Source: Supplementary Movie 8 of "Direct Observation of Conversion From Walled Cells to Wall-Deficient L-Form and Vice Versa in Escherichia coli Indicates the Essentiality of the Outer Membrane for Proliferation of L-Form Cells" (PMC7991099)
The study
The authors use a microfluidic device to film Escherichia coli switching between walled rods and the wall-deficient state called the L-form, and test what the outer membrane does in it.

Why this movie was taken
It tests a drug that acts on the outer membrane but is described as not affecting the inner membrane. Wild-type BW25113 cells are held under a 0.7 µm ceiling in high-Mg2+, sucrose-containing (hypertonic) medium under anaerobic conditions. Penicillin G, which blocks cell wall synthesis, is present from time 0; polymyxin B nonapeptide is added 5 h later. The label in the frames changes from "−nona peptide" to "+nona peptide". Single panel, phase contrast, no fluorescent marker. The large square-like structures are braces of the device, not cells. One image every 10 min; the printed clock (hour:min) runs from 00:00 to 10:00. The scale bar is probably 5 µm, as in the related figure.

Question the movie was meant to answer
How do the cells look and behave under penicillin G before and after the nonapeptide is added?

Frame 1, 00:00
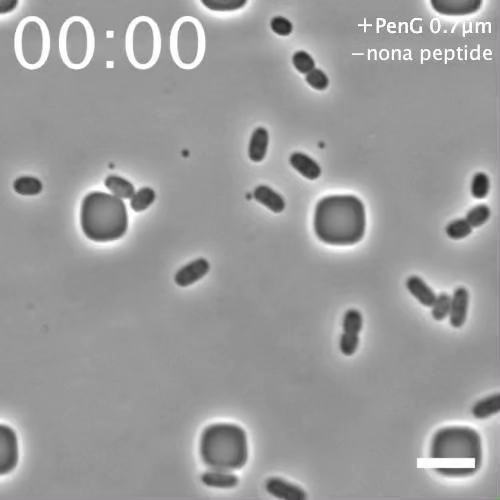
These E. coli still hold the shape their cell wall gives them: short rods about 2 to 3.5 µm long, several paired end to end with a deep constriction, so they had been growing and dividing until the drug arrived. The envelope has three layers: an inner membrane enclosing the cytoplasm, a thin peptidoglycan mesh that sets the rod shape and bears turgor, and an outer membrane whose outer face is lipopolysaccharide, cross-bridged by Mg2+ and anchored to the wall by lipoproteins.

Penicillin G blocks the enzymes that cross-link new peptidoglycan, while existing hydrolases keep cutting the old mesh. In ordinary medium such cells usually burst; here sucrose lowers the osmotic load and Mg2+ stabilises the outer membrane, so some may survive as L-forms. Anaerobic growth probably helps by limiting oxidative damage. The nonapeptide, due at 5 h, binds lipopolysaccharide and loosens its packing, which tests whether wall-less cells depend on the outer membrane for support.

At time 0 no cell shows bulging or rounding, as expected before the wall has had time to fail. Most cells are phase-dark, meaning dense, retained cytoplasm; a few paler ones, such as the middle cell of the trio, are probably just thinner or less dense, since their outlines are intact.

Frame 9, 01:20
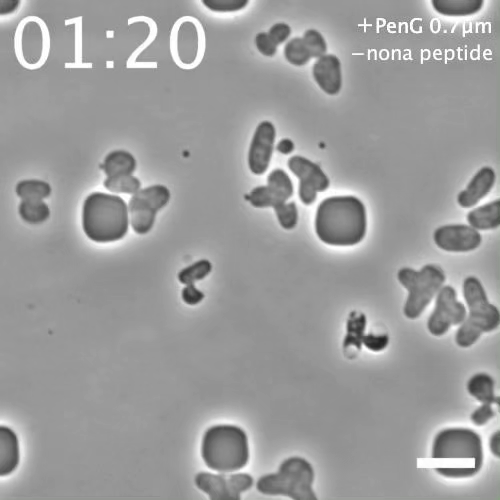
Penicillin G has now broken the wall, but only after a period of continued growth. For about 50 minutes most cells lengthened and widened as rods, because penicillin does not stop the synthesis of cytoplasm and membrane. In the lower paired cell the constriction smoothed out by 00:40, suggesting septum building failed and division reversed. Bulges then emerged, in a few cells by 00:40 to 00:50 and in many by 01:10 to 01:20, often from mid-cell, leaving two rod-like arms still shaped by old wall. This probably marks a breach where septal wall was being cut but not replaced.

Outcomes differ. The trio swelled into large, even lobed bodies. The lower pair pushed out a round bulge by 00:50, then became dark and granular, with cytoplasm pulled back from a faint outer boundary. Because its contents stay dense, the inner membrane has probably collapsed inward with water loss and arrest, not opened wide, inside a persisting outer envelope. The rod left of it bulged early but has hardly grown since, and by 01:20 the upright rod between the braces has extruded a small round body, still tied to it, so a breach does not always lead to growth.

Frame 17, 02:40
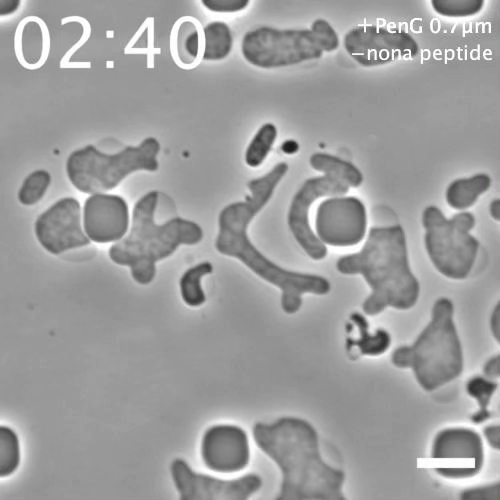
The survivors now grow as wall-deficient cells: they keep making cytoplasm and membrane without rod geometry. Flattened under the ceiling, most spread into broad, irregular bodies several times their earlier area, while blunt arms about as wide as the original rods persist, probably capped by old wall. Growth is not always sheet-like: one cell between the braces extends as a branched tube, and its neighbour curves around a brace, so remaining wall patches and the device may both guide shape.

From about 01:50 to 02:00, pale pockets bounded by a thin line appear on growing cells, then enlarge and become common. This is probably outer membrane lifting off the inner membrane as its wall anchorage is lost, leaving swollen periplasm. Because these cells keep growing, such a pocket alone does not signal death.

Two cells fail to make the switch. The upright rod and the small round body it extruded both turn dark by 01:30, joined only by a thin thread, and the early-bulging rod also shrinks and darkens, suggesting water loss and arrest. No nonapeptide is present yet, so the separation of the envelope arises under penicillin alone.

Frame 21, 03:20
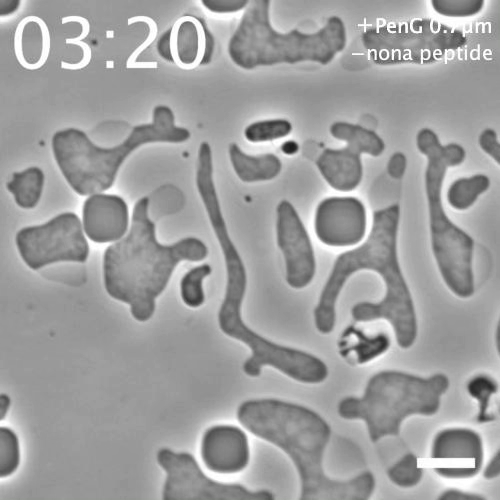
The wall-deficient cells now split into smaller bodies without building a walled septum: arms stretch, thin to a neck and break. The branched tube releases its upper end by 03:00. The cell curved around the brace narrows from 03:00 and parts by 03:20, leaving a tapered spindle. In other L-forms, excess membrane synthesis can drive such fission without FtsZ; surplus surface is the probable cause here too, although this movie cannot test FtsZ.

Two cells suggest that the envelope layers divide separately. In the cell beside the brace, and in the lower one that passed from compact to elongated, the cytoplasm breaks in two by 03:20, yet a pale pocket still spans the gap. The inner membrane has probably pinched off while a shared outer membrane holds both pieces. The lower cell's main body then broadens, suggesting recoil of a stretched arm.

The free bean-shaped fragment enlarges, so it probably remains viable. The dark rods do not grow.

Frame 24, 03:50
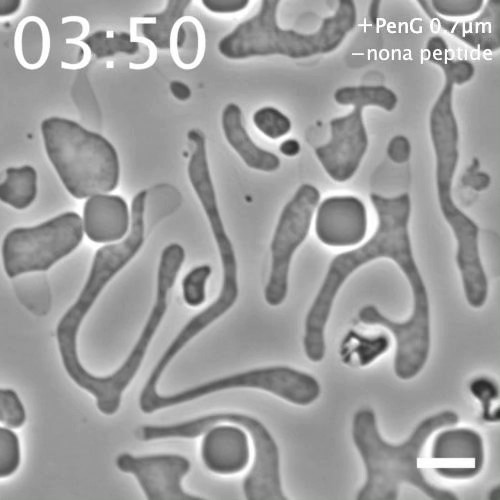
The wall-deficient cells are turning broad sheets into long, narrow arms, a shape that carries more membrane for the same cytoplasm. The large body beside the left brace opens a cleft by 03:30 and is a thin U by 03:50, while a side knob on the long tube is drawn out into a sharp elbow. Surplus membrane synthesis probably drives this. Both turning points move several micrometres toward the same open space, so medium flow or local adhesion may help pull them.

Fission continues. In the upper-left cell the cytoplasmic bridge breaks by 03:40 while a pale pocket still spans the gap; the main body then broadens and keeps the pocket as a tail. This supports the inner membrane parting before the outer one.

Separation does not guarantee survival. A small body beside the right-hand tube crumples from 03:30 into a granular remnant, probably lysed, whereas the bean near the dark rod lengthens. That rod itself becomes shorter and rounder, perhaps late wall failure.

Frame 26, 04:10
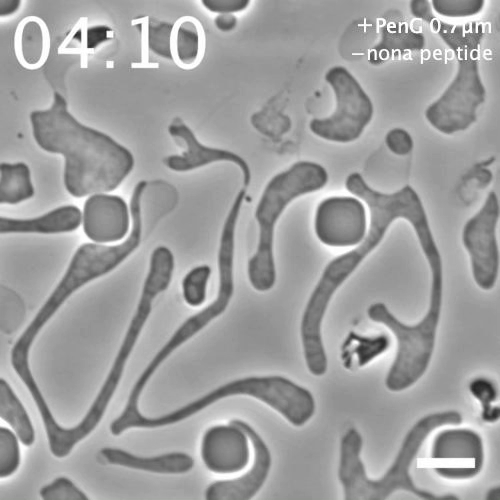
Fission is now outpacing visible enlargement: three strained necks give way by 04:00. The hammer-headed cell loses its crosspiece, the right-hand tube parts into an upper body and a short spindle, and the cell arching over the lower brace sheds its arm as a separate dumbbell. The upper body of the tube then rounds into a broad bulb, and the hammer-headed cell's main body becomes compact and curls around a pale pocket. This relaxation suggests the necks were under tension.

The U-shaped cell continues to lengthen into thinner arms, while the long tube's upper arm bends and narrows to a thread without clearly breaking. Near the right brace, the small body still shares its pale pocket with its parent, so an intact outer membrane can probably delay separation for tens of minutes.

The shortened dark rod becomes a pale, crumpled remnant between 04:00 and 04:10, so it probably lysed. The neighbouring bean is no longer identifiable, leaving its fate unknown.

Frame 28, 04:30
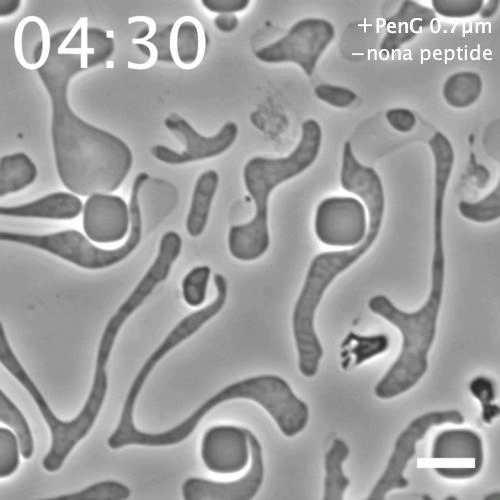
Narrow tubes are now failing at several necks, so one wall-deficient cell can yield several progeny quickly. The long tube's upper thread breaks by 04:20 and the forked piece pulls in its tail as a short, blunt arm. A second neck then forms in the remaining tube and breaks by 04:30, freeing a rod-like piece. Uneven membrane surplus and tension probably set where these breaks occur, since the products differ in size and shape.

The cell by the right brace gives the clearest case of layered division. Its crosspiece thins by 04:20 and parts by 04:30, yet one enlarged pale pocket still links both halves and the earlier small body. Three cytoplasmic compartments therefore probably share one outer membrane.

Pockets may not be permanent: the large upper-left cell pushes cytoplasm through the pale region above it, forming a broad neck. The crescent cell becomes a dumbbell, then narrows almost to separation. All this still precedes the nonapeptide.

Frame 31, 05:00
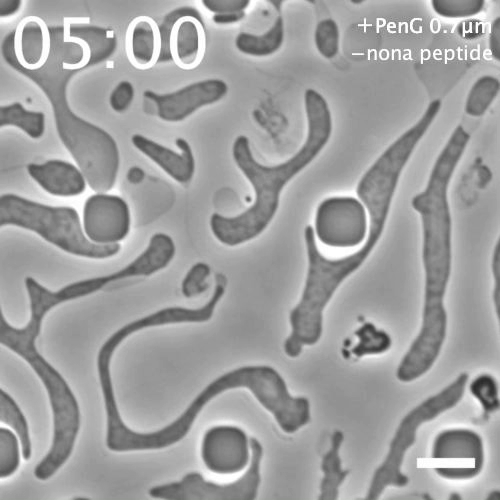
The wall-deficient cells keep dividing and reshaping, and because the label still reads −nona peptide, this is the last look before the drug acts. Beside the right brace, the shared outer membrane has now probably parted: by 04:40 the right half is free, while the pale pocket and small body stay with the left. That half's thin arm then shortens and thickens, absorbing most of its side knob. By 05:00 its tip is a separate cytoplasmic body joined by a pale bridge, again suggesting that the inner membrane parts first.

At the left brace, a cytoplasmic thread breaks by 04:40. The main cell withdraws around the brace, leaving a tiny body with the pocket, so fission can share outer membrane and cytoplasm very unequally. The large upper-left cell probably shifts cytoplasm through its neck, since its lower lobe shrinks as the upper one widens. What remains of the long tube bends into a new U, while the former U-shaped cell has opened into a branched cell by the left brace. The new U's far end already carries knobs by 04:50, before any nonapeptide.

Death also precedes the nonapeptide: the small dark body near the tip of this new U collapses into a pale remnant by 04:50, probably lysed.

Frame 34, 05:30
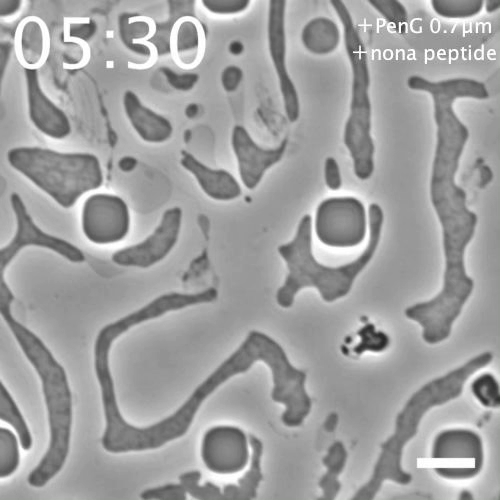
With the nonapeptide now present (label changed by 05:10), the cells stay alive but their surfaces become irregular. The cell around the lower brace turns scalloped, and by 05:30 the right-hand tube and the lower half of the middle-brace cell carry pointed lobes. In walled bacteria the nonapeptide can throw the outer membrane into finger-like projections, but those are seen by electron microscopy (PMC6359160), far finer than these micrometre-sized lobes. Knobs also existed before the drug, and cells under penicillin alone in a companion movie grow similar lobes, so the lobes cannot be assigned to it.

Fission continues: the middle-brace cell parts by 05:10, and the central forked cell separates into several bodies by 05:30, two still flanking a pale pocket. Near the left brace, a pale bridge joins two cytoplasmic pieces from 05:10 to 05:30. The outer membrane therefore probably still forms a continuous layer.

The large, unusually pale upper-left cell collapses by 05:20 into beaded strands, probably lysis. Its pallor suggests it was already vulnerable, and earlier deaths prevent blaming the drug. The U-shaped cell survives intact.

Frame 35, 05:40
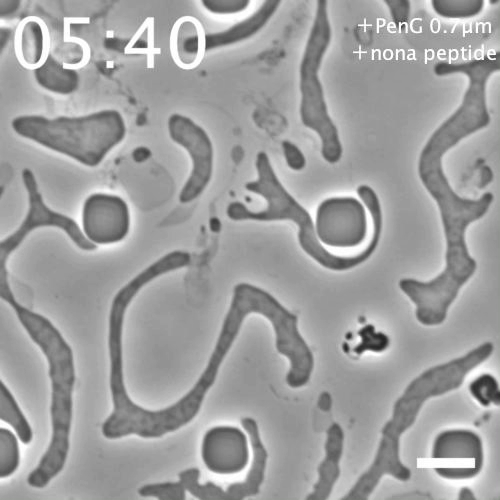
With 30 to 40 minutes of nonapeptide exposure, the wall-deficient cells remain alive and their contours are partly smoothing. The cell around the middle brace loses most of its scallops as its body shifts outward and its connection around the brace narrows into a smooth arm, leaving a few prongs. On the right-hand tube one lobe becomes a blunt side arm, and the U-shaped cell's knobbly end also smooths. The scallops are therefore probably transient folds of surplus membrane, drawn smooth as cells stretch, and not lasting damage to the envelope.

The crescent by the left brace has probably moved past it, keeping a pale tail but losing its link to the branched cell, so the bridge seems to have parted. The swollen pocket carrying the tiny dark body stays intact, suggesting that this outer membrane is still continuous.

Most of the small central bodies are gone from their places while neighbouring cells shift several micrometres, so flow probably carried them off; lysis cannot be excluded.

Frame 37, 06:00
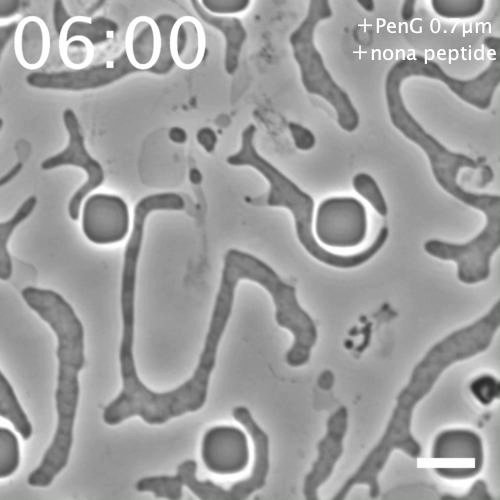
An hour into nonapeptide exposure, the wall-deficient cells still grow, stretch and divide, so loosening lipopolysaccharide has not quickly stopped fission or caused widespread lysis. The branched cell by the left brace loses its link to the long lower cell by 05:50, then splits again by 06:00; a pale pocket stays with one piece. The middle-brace cell sheds a rounded knob by 05:50, and its curved arm thins until a teardrop separates by 06:00, its tail pointing at the broken neck, as expected if a tube is pulled apart.

Flow probably does some of the pulling: the U-shaped cell's free arm lengthens and straightens in the same direction that the crescent and small loose bodies are carried, and the large triangular cell draws out into a tube. Growth supplies surface as well, because the U-shaped cell's area rises from about 64 to 71 µm² between 05:40 and 06:00.

The pocket bearing a tiny dark body remains intact, so the outer membrane has not obviously dissolved. One already condensed dark cluster pales to granules between 05:50 and 06:00, probably spilling its contents; similar deaths preceded the drug.

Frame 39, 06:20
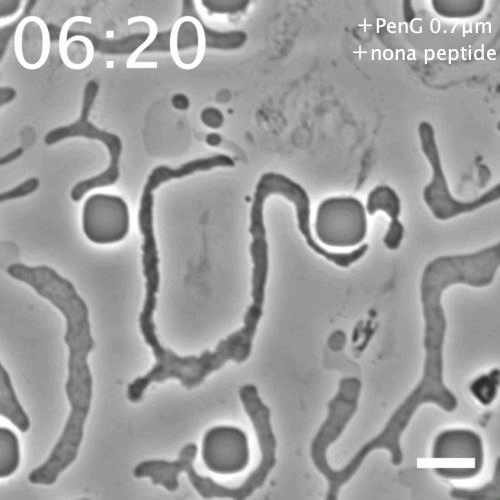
About 80 minutes into nonapeptide exposure, the cells near the middle brace are abruptly stressed while others are not. The U-shaped cell is nearly smooth at 06:10, having grown to about 77 µm², yet by 06:20 most of its length is clearly darker and finely ragged, and its area has fallen to about 67 µm². It has probably lost water: the cytoplasm condenses and leaves surplus envelope to crinkle. A small two-lobed body beside the middle brace is just as dark, so the cause is probably local to this region. The nonapeptide could make cells more prone to this, although dark, shrunken cells also occurred before the drug.

The middle-brace cell lay between these two. It is intact at 06:10 but gone by 06:20, with a broad granular ghost beside its former position, so it probably burst. Similar faint debris appears near the right-hand tube, which had split by 06:10 and lost a large piece by 06:20.

The lower-right tube stays smooth, keeps its tone and lengthens, and the branched cell by the left brace also survives, so susceptibility varies. The large pale pocket nearby persists, so outer membrane is not universally lost.

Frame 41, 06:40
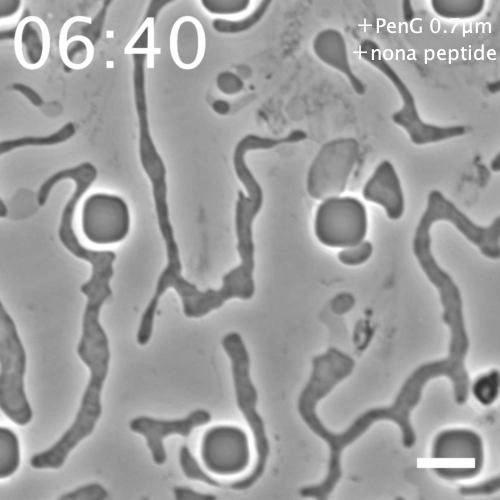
The U-shaped cell recovers: by 06:30 its ragged, condensed arms are smoother and paler, and its area is partly regained. The dark two-lobed body beside the middle brace pales over the same 20 minutes, relaxing into a compact triangle by 06:40 without dividing. A ruptured inner membrane is unlikely to mend so fast, so both cells probably suffered a brief, reversible water loss that left surplus envelope folded. By 06:40 the U's free arm runs straight past the top of the field, probably drawn by flow. Fine notches return along its base, so such folds come and go.

Fission also continues about 100 minutes into nonapeptide. The U's other arm leaves a small crescent below the middle brace by 06:30, then apparently sheds its broad end. That pale body may be swollen and dilute, with uncertain viability. The cell around the lower brace loses its scalloped end as a smoother three-armed body.

The branched cell and large pocket near the left brace have left their places, more likely carried off than lysed. Elsewhere, a pale pocket persists on the lower-right tube.

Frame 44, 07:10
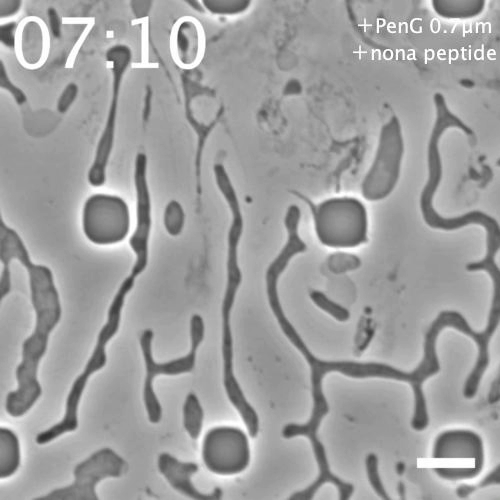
About two hours into nonapeptide exposure, the wall-deficient cells still reshape and divide, but more bodies are now being lost. The tubes turn into thinner ones: the long cell by the left brace separates from its crescent by 06:50, then narrows, darkens and beads by 07:00 before its thread toward the top breaks. Surplus membrane, flow and probably some water loss could all thin it. The three-armed cell becomes a four-armed H, and the lower-right network converts its broad end into arms and frees a rod by 07:10, so surface expansion continues.

The pale body above the middle brace gives way to stringy debris by 07:10, supporting my suspicion that it was swollen and fragile; the triangle beside it turns paler and lengthens at the same time but stays whole. The teardrop rounds up and pales by 06:50 and is no longer in its place by 07:10, so its fate is unknown. The U-shaped cell breaks up by 06:50, and one probable fragment ends as thin strands around a pale space, likely severe damage. The nonapeptide may contribute, but cells also collapsed before it was added. Pale pockets persist beside viable-looking cells.

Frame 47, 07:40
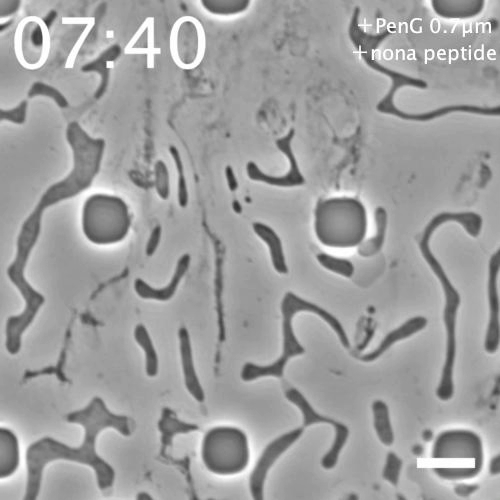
Two hours 40 minutes into nonapeptide exposure, division and collapse run side by side. The long cell beside the left brace turns thin, pale and ragged by 07:20, then breaks into granular strands, so its darkening and beading beforehand were probably the first signs of failure. The central tube first divides, but its lower piece, still solid at 07:30, is a beaded filament by 07:40. Both probably lost inner-membrane integrity and spilled cytoplasm, leaving envelope remnants; unlike the U-shaped cell's crinkling, this shows no recovery. The spiky cell by the lower brace is ragged but still dense, so its fate is open. Weakened outer membrane could contribute, but cells under penicillin alone in a companion movie also collapse into ragged strands by these times, so this kind of death does not need the nonapeptide.

Neighbours still thrive: the H-shaped cell yields four compact bodies, its first arm freed by 07:20, and the large network splits at several junctions by 07:30. Near the middle brace, a small body lengthens beside its pale pocket, so outer membrane probably persists there.

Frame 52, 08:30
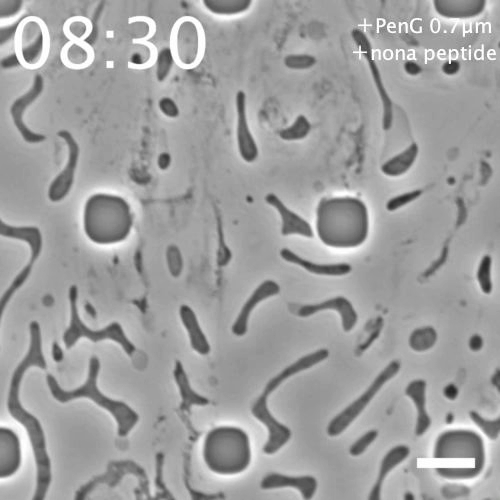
Three hours 20 minutes or more into nonapeptide exposure, fission dominates: branched wall-deficient cells resolve into shorter, mostly smooth, dense bodies. The largest tenth of bodies start at about 15 µm² at 07:30 but only 6 to 7 µm² by 08:30, while intact bodies become about a third more numerous; under penicillin alone in a companion movie the large cells remain at 17 to 18 µm² at this age, so the nonapeptide may favour breakup into small pieces. The central network loses its right-hand piece by 07:50, then releases its remaining arms over the next 20 to 30 minutes. Pale bridges outlast several cytoplasmic breaks, and one tethers a body to a tiny dark bead from 08:10 to 08:20, again suggesting that the inner membrane parts first.

The pocket by the middle brace is the strongest evidence that outer membrane remains continuous. It holds two cytoplasmic bodies, stretching into a long sac between them by 08:30 without visibly rupturing. The nonapeptide may loosen lipopolysaccharide packing, but has not dissolved this layer.

Death continues alongside. The J-shaped cell beside the left brace thickens by 08:00, then probably becomes a thin, granular strand by 08:10, suggesting lysis. The spiky cell by the lower brace instead stays dense and becomes smoother.

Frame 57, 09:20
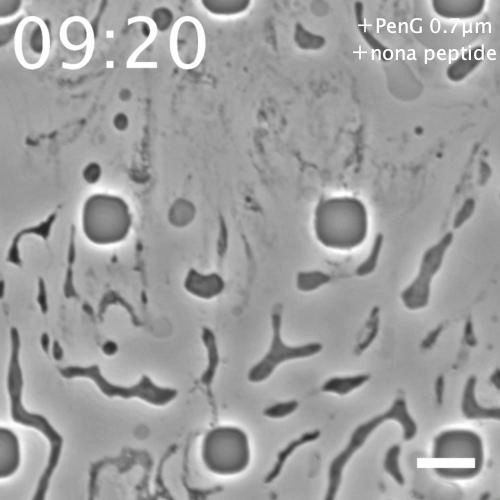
Damage now rivals fission: about four hours into nonapeptide exposure, more cells pass through a dark, pointed state and then die. The triangular cell beside the middle brace shrinks and darkens by 08:40 and, like its curved neighbour, is reduced to thin strands by 08:50. The upper branched cell by the left brace loses an arm by 09:00, turns dark and spiky by 09:10, then becomes a pale arch. In these cells, water loss probably condenses the cytoplasm before the inner membrane fails. Unlike the U-shaped cell, these do not recover, although whether the drug is responsible remains unproven.

The pocket supports persistent outer membrane. At 09:10 one cytoplasmic body still hangs from the sac by its tapered end; by 09:20 it has left, while the sac stays on the other body and its free end has rounded up. The membrane therefore probably parted and resealed, and did not dissolve.

Survivors still divide. The S-shaped cell splits by 08:40, its lower part growing three arms, and the rod reaching the middle brace breaks by 09:20, leaving a faint bridge.

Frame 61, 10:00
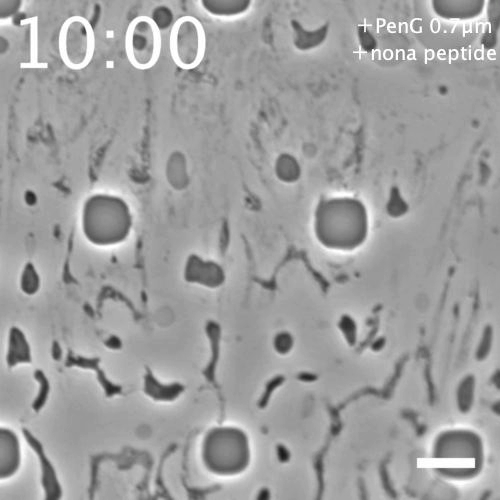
Five hours into nonapeptide exposure, wall-deficient cells still divide, but large branched ones fail abruptly. The arched cell beside the lower-right brace is smooth at 09:30, then thin, ragged and broken at its apex by 09:40, and keeps fading. The three-armed cell, smooth at 09:40, becomes a ragged arch by 09:50. Both probably lost inner-membrane integrity and spilled cytoplasm. Neither shows the dark, pointed stage of the earlier deaths, although one shorter than 10 minutes could be missed, while a dark spindle nearby survives to divide by 10:00.

The long left tube breaks into three and the wavy cell into two, while fragments by the middle brace pull apart and one rounds up, as released tension would allow. A fragment shed by the three-armed cell keeps a pale cap to 09:40, so outer membrane probably persists. Overall, the nonapeptide stops neither shape change nor fission. Dense cell area in the field has fallen by about half since 05:00, against about 40% under penicillin alone in a companion movie, where ragged remnants also form but broader cells survive. Prolonged penicillin therefore probably explains much of the decline, with the nonapeptide at most adding to it.

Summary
Penicillin G blocks peptidoglycan cross-linking while hydrolases keep cutting the old mesh, and sucrose and Mg2+ probably keep wall-less cells from bursting. The E. coli begin as walled rods, lengthen and widen for about 50 minutes, then bulge, mostly by 01:10 to 01:20. Survivors spread into flattened, wall-deficient bodies. From about 01:50, pale pockets appear, probably where outer membrane lifts off the inner membrane. From 03:00, cells draw into arms whose necks thin and break; surplus membrane probably drives this, and flow probably helps pull.

After the nonapeptide arrives (label changed by 05:10), growth, reshaping and fission continue; the U-shaped cell enlarges by about a fifth from 05:40 to 06:10. By 07:10, the survivors include slender tubes and a branched network, which later breaks into compact bodies. Collapse becomes more frequent from about 07:00, and abrupt in some large branched cells at 09:40 to 09:50. By 10:00, small, often angular, dense cells lie among ragged remnants, probably left when inner membranes failed.

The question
The movie answers this partly. Under penicillin alone, cells become broad or tubular, mostly smooth, with large pale pockets, and they divide; a few die (03:50, 04:10, 04:50). With nonapeptide they do not lyse together and keep dividing to 10:00. Early scalloping is partly transient (05:30 to 05:40). Later, cells are thinner, darker, smaller and more numerous, and remnants accumulate (07:10, 09:20, 10:00). From 05:00 to 10:00 intact bodies per area roughly double and dense cell area halves. In a companion penicillin-only movie under the same ceiling, cells also narrow, collapse into ragged strands and lose about 40% of their area, but larger cells persist, numbers rise only about 1.3-fold and surviving cells do not darken. The nonapeptide therefore probably promotes breakup and condensation, on top of a decline that penicillin alone can cause; single fields and flow limit this comparison. Whole polymyxin B acts differently in its companion movie: cells turn ragged and then stay fixed in shape. Pale pockets persist here, so the nonapeptide does not visibly strip away the outer membrane, though phase contrast cannot show its state.

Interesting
First, the cytoplasm often divides before the pale pocket does; at 04:30 three compartments seem to share one. Inner and outer membranes may therefore undergo fission separately, with the outer membrane delaying release. I am fairly confident of the sequence, less so of the membranes' identity. Two-colour membrane markers plus a periplasmic reporter would test it.

Second, the U-shaped cell and a small body beside the middle brace both darken at 06:20, as the cell between them bursts, then pale again by 06:30 to 06:40, whereas later dark, spiky cells die. Condensation may be reversible water loss until the inner membrane fails. My confidence is moderate, from one local episode. Osmotic shifts with membrane-potential and permeability dyes, imaged every few seconds, would test it.

Third, some cells that collapse keep their branched outline as ragged strands (09:40 to 10:00) instead of rounding into vesicles. Similar strands form under penicillin alone, so this is not specific to the nonapeptide. Surface adhesion, residual wall or a stiff outer layer could hold this shape. Confidence in the cause is low. Peptidoglycan and lipopolysaccharide labels, and non-adhesive chambers, would separate these.

